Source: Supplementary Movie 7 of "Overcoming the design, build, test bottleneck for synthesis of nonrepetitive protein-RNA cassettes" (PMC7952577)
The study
The authors measure how the coat proteins of three phages (PP7, MS2 and Qβ) bind many RNA hairpin variants in bacteria, train neural networks on the scores, and use them to design RNA cassettes with ten different, non-repeated binding sites. The cassettes are then tested in mammalian cells.

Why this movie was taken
It tests a cassette of ten PP7 sites predicted by the model. Live human U2OS osteosarcoma cells were transiently transfected with a plasmid for the cassette RNA (CMV promoter) and one for PCP-3xGFP, the PP7 coat protein fused to three GFPs. Green reports PCP-3xGFP, whether or not bound to RNA; brightness may differ between cells because transfection is transient. The grey layer appears to be the transmitted-light (DIC) image. Single panel, 51 frames, one focal plane, epifluorescence, 40x oil objective, 37 °C. Methods give 1.5 s exposure and 30 s between frames for time-lapse movies; no clock or scale bar is visible in the frames seen.

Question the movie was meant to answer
How is the green signal distributed in cells given this cassette, and does its distribution change over time?

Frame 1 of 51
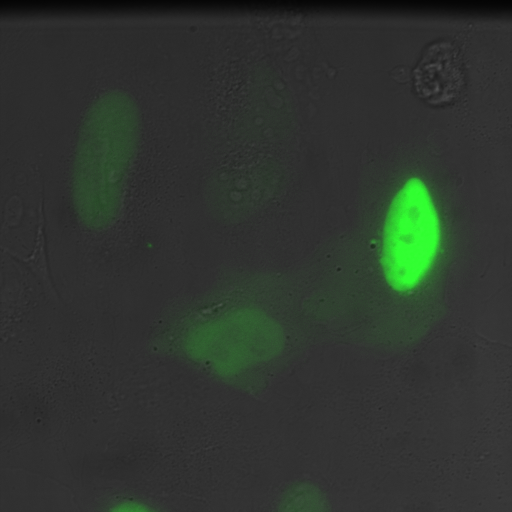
U2OS cells here are making two partners from transfected plasmids: a CMV-driven RNA carrying ten different PP7 hairpins, and PCP-3xGFP, which binds such hairpins as a dimer. Cassette RNA is transcribed in the nucleus and may be exported. If several sites on one molecule are occupied, many GFPs gather on it and it should stand out as a spot above the unbound protein. The movie probes whether the predicted sites achieve this in living cells, and whether any spots move or persist.

At the start, PCP-3xGFP is concentrated in nuclei, with a weaker cytoplasmic haze around the central cell and near the brightest one. A dimer carrying six GFPs should be too large to diffuse readily through nuclear pores, so this probably reflects active import through a nuclear localization signal. Coat proteins are often given one so that unbound protein collects in the nucleus [PMC6913125], although the background does not mention one. Dark patches inside the brightest nucleus, and fainter ones in the central nucleus, are probably nucleoli, which exclude the protein. Expression ranges from intense to barely detectable, as expected from uneven plasmid uptake.

No clear RNA spots stand out within the nuclei; the dimmer ones hold no bright foci, and the brightest is near saturation, which could hide them. A few small bright points outside nuclei could be RNA-protein particles, protein aggregates or debris; one frame cannot distinguish these.

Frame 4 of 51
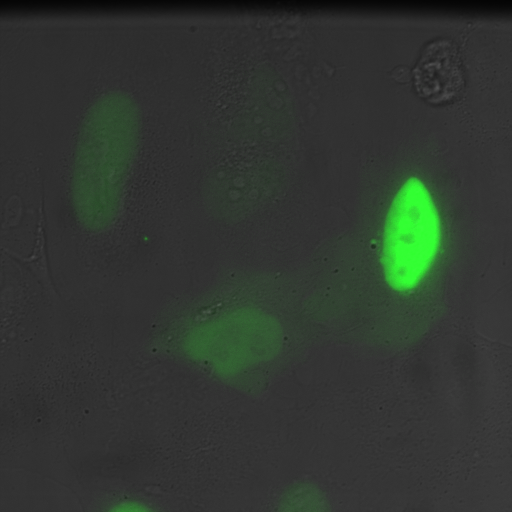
PCP-3xGFP holds a steady distribution over these roughly 90 s: each nucleus keeps its brightness and outline, the cytoplasmic haze persists, and no distinct spots emerge in the nuclei. Import and retention probably balance loss from the nucleus, though a constant pattern says nothing about how fast individual molecules exchange.

The small bright particle outside the elongated nucleus does move. It shifts most in the first 30 s, then makes smaller steps, the last partly backward. That weakens the idea of debris stuck to the glass. The irregular path fits loosely confined diffusion in cytoplasm better than sustained motor-driven transport, but brief runs could be missed between frames. It could be a PCP-coated RNA cluster, a protein aggregate or a labelled vesicle, since motion alone does not show RNA binding.

The point beside the brightest nucleus instead stays next to its dark granule, so it may be anchored or associated with that body. Other dark granules, probably vesicles or lipid droplets, rearrange in the nearby cytoplasm, so these cells remain active.

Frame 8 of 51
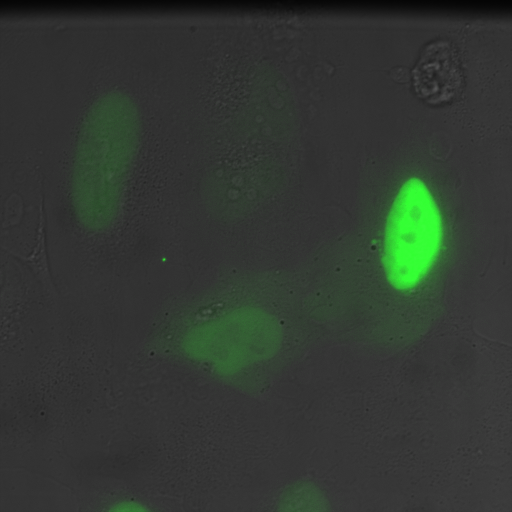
The mobile PCP-3xGFP-positive particle outside the elongated nucleus now makes headway. Over these two minutes it moves toward the central cell, ending roughly a fifth of that nucleus's length away. It advances in modest steps, with one much larger step in the third interval, and does not turn back. Four steps are too few to separate a brief motor-driven run along a microtubule from free diffusion, which also gives an occasional large step and a chance run in one direction. The particle smears just after its large step and is then sharper and about twice as bright at its peak, so it has probably moved nearer the focal plane rather than gained that much coat protein. An RNA cluster, aggregate or vesicle could all do this.

The bulk PCP-3xGFP pool is unchanged. Nuclei keep their signal, the brightest still excludes it from its probable nucleoli, and no distinct nuclear RNA spots appear. The point beside that nucleus remains with its dark granule while other granules rearrange, strengthening the case that it is anchored.

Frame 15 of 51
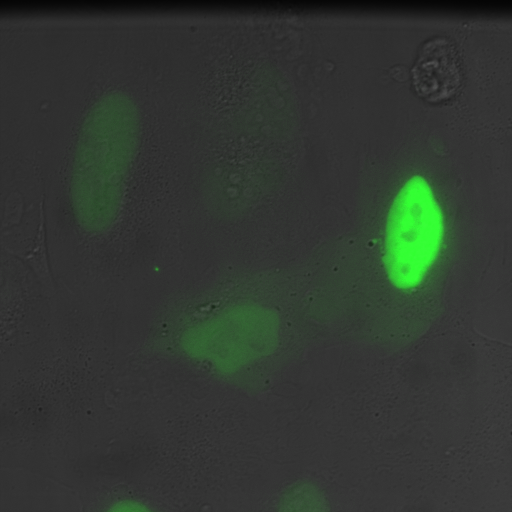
The mobile PCP-3xGFP-positive particle reverses course, so its last advance was not steady directed transport. Over these 3.5 minutes it edges toward the central cell, with its largest forward step near the middle. It then jumps most of the way back in one 30 s interval before creeping forward again, for only a small net gain. Random movement fits, as does a cargo tugged both ways by opposing microtubule motors. It stays a single spot, but that still does not show that it contains cassette RNA.

The central cell's nucleus changes outline modestly, its rounded end becoming blunter, probably as the cytoskeleton pushes on it; its PCP-3xGFP remains nuclear. The brightest nucleus also shifts slightly but keeps its probable nucleoli. The point beside it remains with the dark granule even as their relative positions change a little, suggesting a flexible association. No distinct nuclear RNA spots have appeared.

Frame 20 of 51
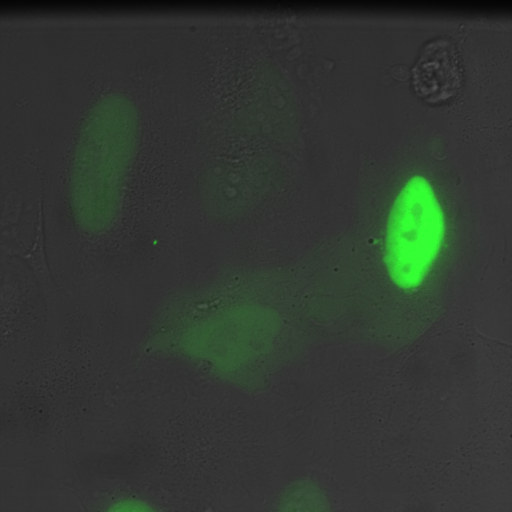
The central cell suddenly spills part of its nuclear PCP-3xGFP into its cytoplasm, most likely because the nuclear envelope ruptures. In the 30 s after 8 min, the tapered, tail-side end of its nucleus dims by about an eighth while the cytoplasm just outside that end brightens by about a fifth. The loss then spreads: by 9.5 min the whole nucleus has dropped by about a sixth, cytoplasm on all sides has gained, and the nucleus-to-cytoplasm ratio has fallen from about 2.8 to 2.1. Bleaching would dim both compartments, and a focus change should affect neighbouring nuclei, which stay equally bright and sharp. Export through pores all over the envelope would not be expected to begin at one end. Escape of a nuclear reporter is the usual sign of rupture in other cells [PMC8657813], and curved nuclear poles are favoured sites [PMC8928808]. No envelope marker shows the break here.

The mobile PCP-3xGFP-positive particle travels back, away from the central cell, by roughly a fifth of the elongated nucleus's length. Five steps the same way could be a motor-driven run or chance. The point beside the brightest nucleus stays with its dark granule, and no distinct nuclear RNA spots appear.

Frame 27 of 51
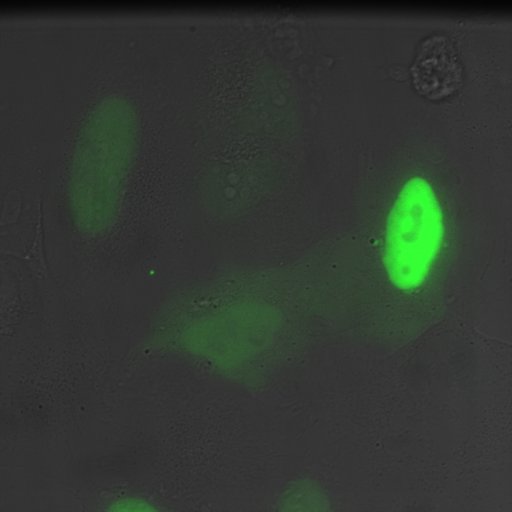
The central cell does not refill its nucleus over these 3.5 minutes: nuclear PCP-3xGFP stays at its lowered level and the nucleus-to-cytoplasm ratio remains near 2.0. The escaped protein has spread through the cytoplasm, so the envelope may still leak, or import may be too slow to restore the gradient yet. Membrane repair in other cells generally takes 10–15 min [PMC13761373], so a lack of recovery this early is not surprising. The partial, stable loss also suggests that much of the protein is held in the nucleus or that the leak was brief.

The mobile PCP-3xGFP-positive particle reverses again, heading back toward the central cell. It jitters for the first minute, takes two nearly equal large steps, slips back, then veers sideways. Its net advance, about a fifth of the elongated nucleus's length, roughly cancels the previous run. This argues against steady cytoplasmic flow; random movement or a cargo switching between opposing motors remains possible. Its persistence favours a stable assembly, without revealing whether cassette RNA is inside.

The brightest nucleus shifts slightly and keeps its probable nucleoli, the point beside it stays with its dark granule, and no distinct nuclear spots appear.

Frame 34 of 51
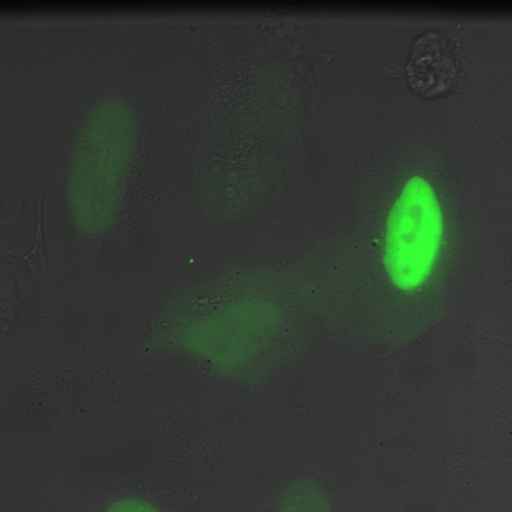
The central cell's nucleus begins to shrink in outline, by about 7% over these 3.5 minutes, while its PCP-3xGFP stays at the lowered level and the nucleus-to-cytoplasm ratio hardly moves from 2.0–2.1. Loss of volume after a rupture could cause this, as could a change in how the cell squeezes the nucleus; one plane cannot tell volume from shape. Import has still not visibly rebuilt the nuclear pool.

The mobile PCP-3xGFP-positive particle now travels sideways, away from the elongated nucleus and past the upper margin of the central cell. After a slight backward move it steps forward over several intervals, slips back, then recovers, for a net shift of over a quarter of the elongated nucleus's length. Because this run crosses its earlier back-and-forth axis, a single microtubule track or tight cage fits less well. Motor cargo switching tracks or diffusion through a wider region remain possible. It lies outside the central cell's visible PCP haze, so it could be in a weakly expressing neighbour or on a cell surface.

The point beside the brightest nucleus swings partway around its dark granule without leaving it, supporting a flexible tether. No distinct nuclear spots appear, so no new evidence of cassette binding appears there.

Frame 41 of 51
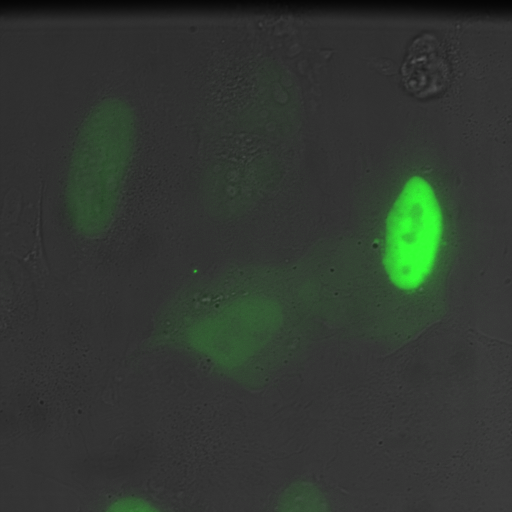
The mobile PCP-3xGFP-positive particle wanders with little net progress, so its earlier sideways run does not become sustained transport. It goes further from the elongated nucleus for about a minute, wavers back and forth, then jumps back in its largest step and turns toward the central cell. After 3.5 minutes it lies less than a tenth of that nucleus's length from its start, close to the edge of the central cell's PCP haze. Random movement is the simplest reading, though brief motor runs could still occur between frames. Its host cell and RNA content remain unknown.

The central nucleus still shows no refilling: about 12 min after its PCP-3xGFP escaped, the nucleus-to-cytoplasm ratio is about 2.1. Its tail-side end draws slightly away from the tail. The brightest nucleus keeps its probable nucleoli, the point beside it stays with its dark granule while other granules shift, and no distinct nuclear spots appear. A faint rounded patch in the haze between the two cells becomes slightly clearer; it may be an out-of-focus body or thicker cytoplasm, and is too diffuse to call an RNA particle.

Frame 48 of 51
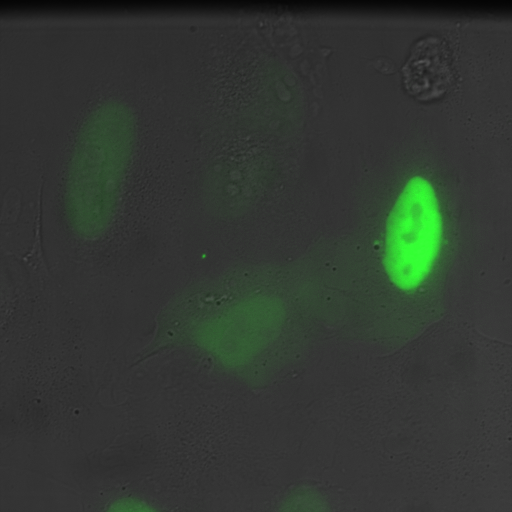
The central cell's nucleus pulls away from the tail. Its tapered end withdraws by about a tenth of the nuclear length over 3.5 minutes, and the nucleus becomes shorter and blunter, while a straight, taut-looking line appears along the tail. Tension in the cytoskeleton between tail and nucleus probably changes as the tail stretches, although neither actin nor adhesions are labelled. Nuclear PCP-3xGFP becomes slightly more concentrated, but the smaller nucleus holds no more of it and the nucleus-to-cytoplasm ratio stays about 2.1, so this is not clear evidence of reimport.

The mobile PCP-3xGFP-positive particle keeps wandering, with steps that repeatedly change direction. It jumps away from the central cell after 30 s, lingers for about a minute, then moves back toward that cell. It next turns away again in two steps nearly as large, ending about an eighth of the elongated nucleus's length from its start. This strengthens the case for random movement over sustained transport. The particle dims briefly in the second-to-last interval, then recovers, so it probably left the focal plane rather than losing and regaining coat protein.

The point beside the brightest nucleus stays with its dark granule, and no distinct nuclear spots appear, leaving cassette binding there unresolved.

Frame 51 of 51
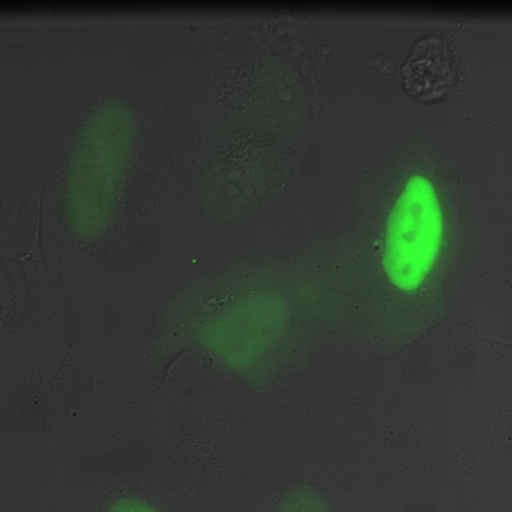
The central cell's tail edge appears to recoil. In the first 30 s, the straight line along the tail gives way to a curved edge closer to the nucleus, which then persists, and the nucleus shifts about a twentieth of its length away from the tail and shortens a little more. Release of adhesion or tension is probable. The PCP-filled tip of the tail is not withdrawn, however; it bends around the curve, so this is a change in the edge rather than complete tail retraction, and the curved edge could partly belong to an unlabelled neighbour underneath.

The mobile PCP-3xGFP-positive particle first steps toward this cell, then jumps back toward the elongated nucleus, then partly returns. Its net shift is under a tenth of that nucleus's length, fitting random movement, with brief motor runs still possible.

Over about 25 minutes, PCP-3xGFP stayed mainly nuclear, without distinct nuclear spots. The exception is the central cell, whose nucleus-to-cytoplasm ratio is still about 2.1 rather than its original 2.8, more than 15 minutes after the probable envelope rupture. The few persistent points outside nuclei may contain cassette RNA, but without an RNA label or no-cassette control this movie cannot establish that.

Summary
U2OS cells make a CMV-driven cassette RNA and PCP-3xGFP, which should bind its PP7 hairpins as dimers. Several occupied sites would gather many GFPs on one molecule, making a spot above the free protein. From 0 to 25 min, PCP-3xGFP stays mainly nuclear, probably through active import, and the brightest nucleus keeps it out of its probable nucleoli. The central cell is the exception. From 8 to 9.5 min its nucleus loses about a sixth of its signal, beginning at the tail-side end, while its cytoplasm brightens and other nuclei do not change. This is most likely a nuclear envelope rupture. The nucleus-to-cytoplasm ratio falls from about 2.8 to 2.1 and has not recovered by 25 min. The nucleus later shrinks in outline and draws away from the tail, whose edge recoils after 23.5 min.

A compact PCP-3xGFP-positive particle outside the nuclei persists throughout. It moves toward the central cell by 3.5 min, reverses repeatedly, shifts sideways between 13 and 16.5 min, then wanders, ending about a third of the elongated nucleus's length from its start. Its successive steps show no consistent direction, so random movement explains it without transport. Another point stays beside a dark granule near the brightest nucleus.

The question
The movie answers this partly. PCP-3xGFP is mainly nuclear, with weaker cytoplasmic haze and a few points outside nuclei, and expression differs greatly between cells (frame 1). The distribution is stable in most cells (frames 1, 27 and 51) but changes in the central one, where nuclear protein spills into the cytoplasm (frames 17 to 20) and stays there. That change reports the nuclear barrier, not RNA binding. One particle moves (frames 1, 8, 27, 41 and 51), while another point stays beside its granule. No distinct nuclear spots appear, although near-saturation in the brightest nucleus, a single plane and abundant free protein could hide them. In the paper's movie of PCP-GFP with the 10xPP7-OL cassette (Supplementary Movie 2), two cells each hold many bright points and lack this strong nuclear concentration, so such points are far scarcer here. The points may contain cassette RNA, but without an RNA label or a no-cassette control, the movie does not show that the predicted sites are bound.

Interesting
First, the central nucleus leaks from one end within about 90 s. I am sure that protein moves from nucleus to cytoplasm; rupture is the best explanation, since bleaching, focus change and export all fit poorly. Curved nuclear poles are favoured rupture sites in other work [PMC8928808], and repair generally takes 10–15 min [PMC13761373], so the lack of recovery could mean a persistent leak or weak import. BAF or cGAS reporters, a lamin marker and a second nuclear reporter would test it.

Second, the mobile particle lies outside visible PCP haze early on and nears the central cell's haze later. It could be an RNA cluster in a weakly expressing cell, an aggregate, a vesicle or material on a cell surface. I am sure it moves, but not what it is. RNA FISH, a membrane marker, a no-cassette control and faster 3D tracking would separate these.

Third, the point near the brightest nucleus swings around its dark granule but never leaves it. This could mean PCP-3xGFP held on or in a lysosome or lipid droplet. The association is clear; its nature is a guess. Organelle dyes and RNA FISH would test it.

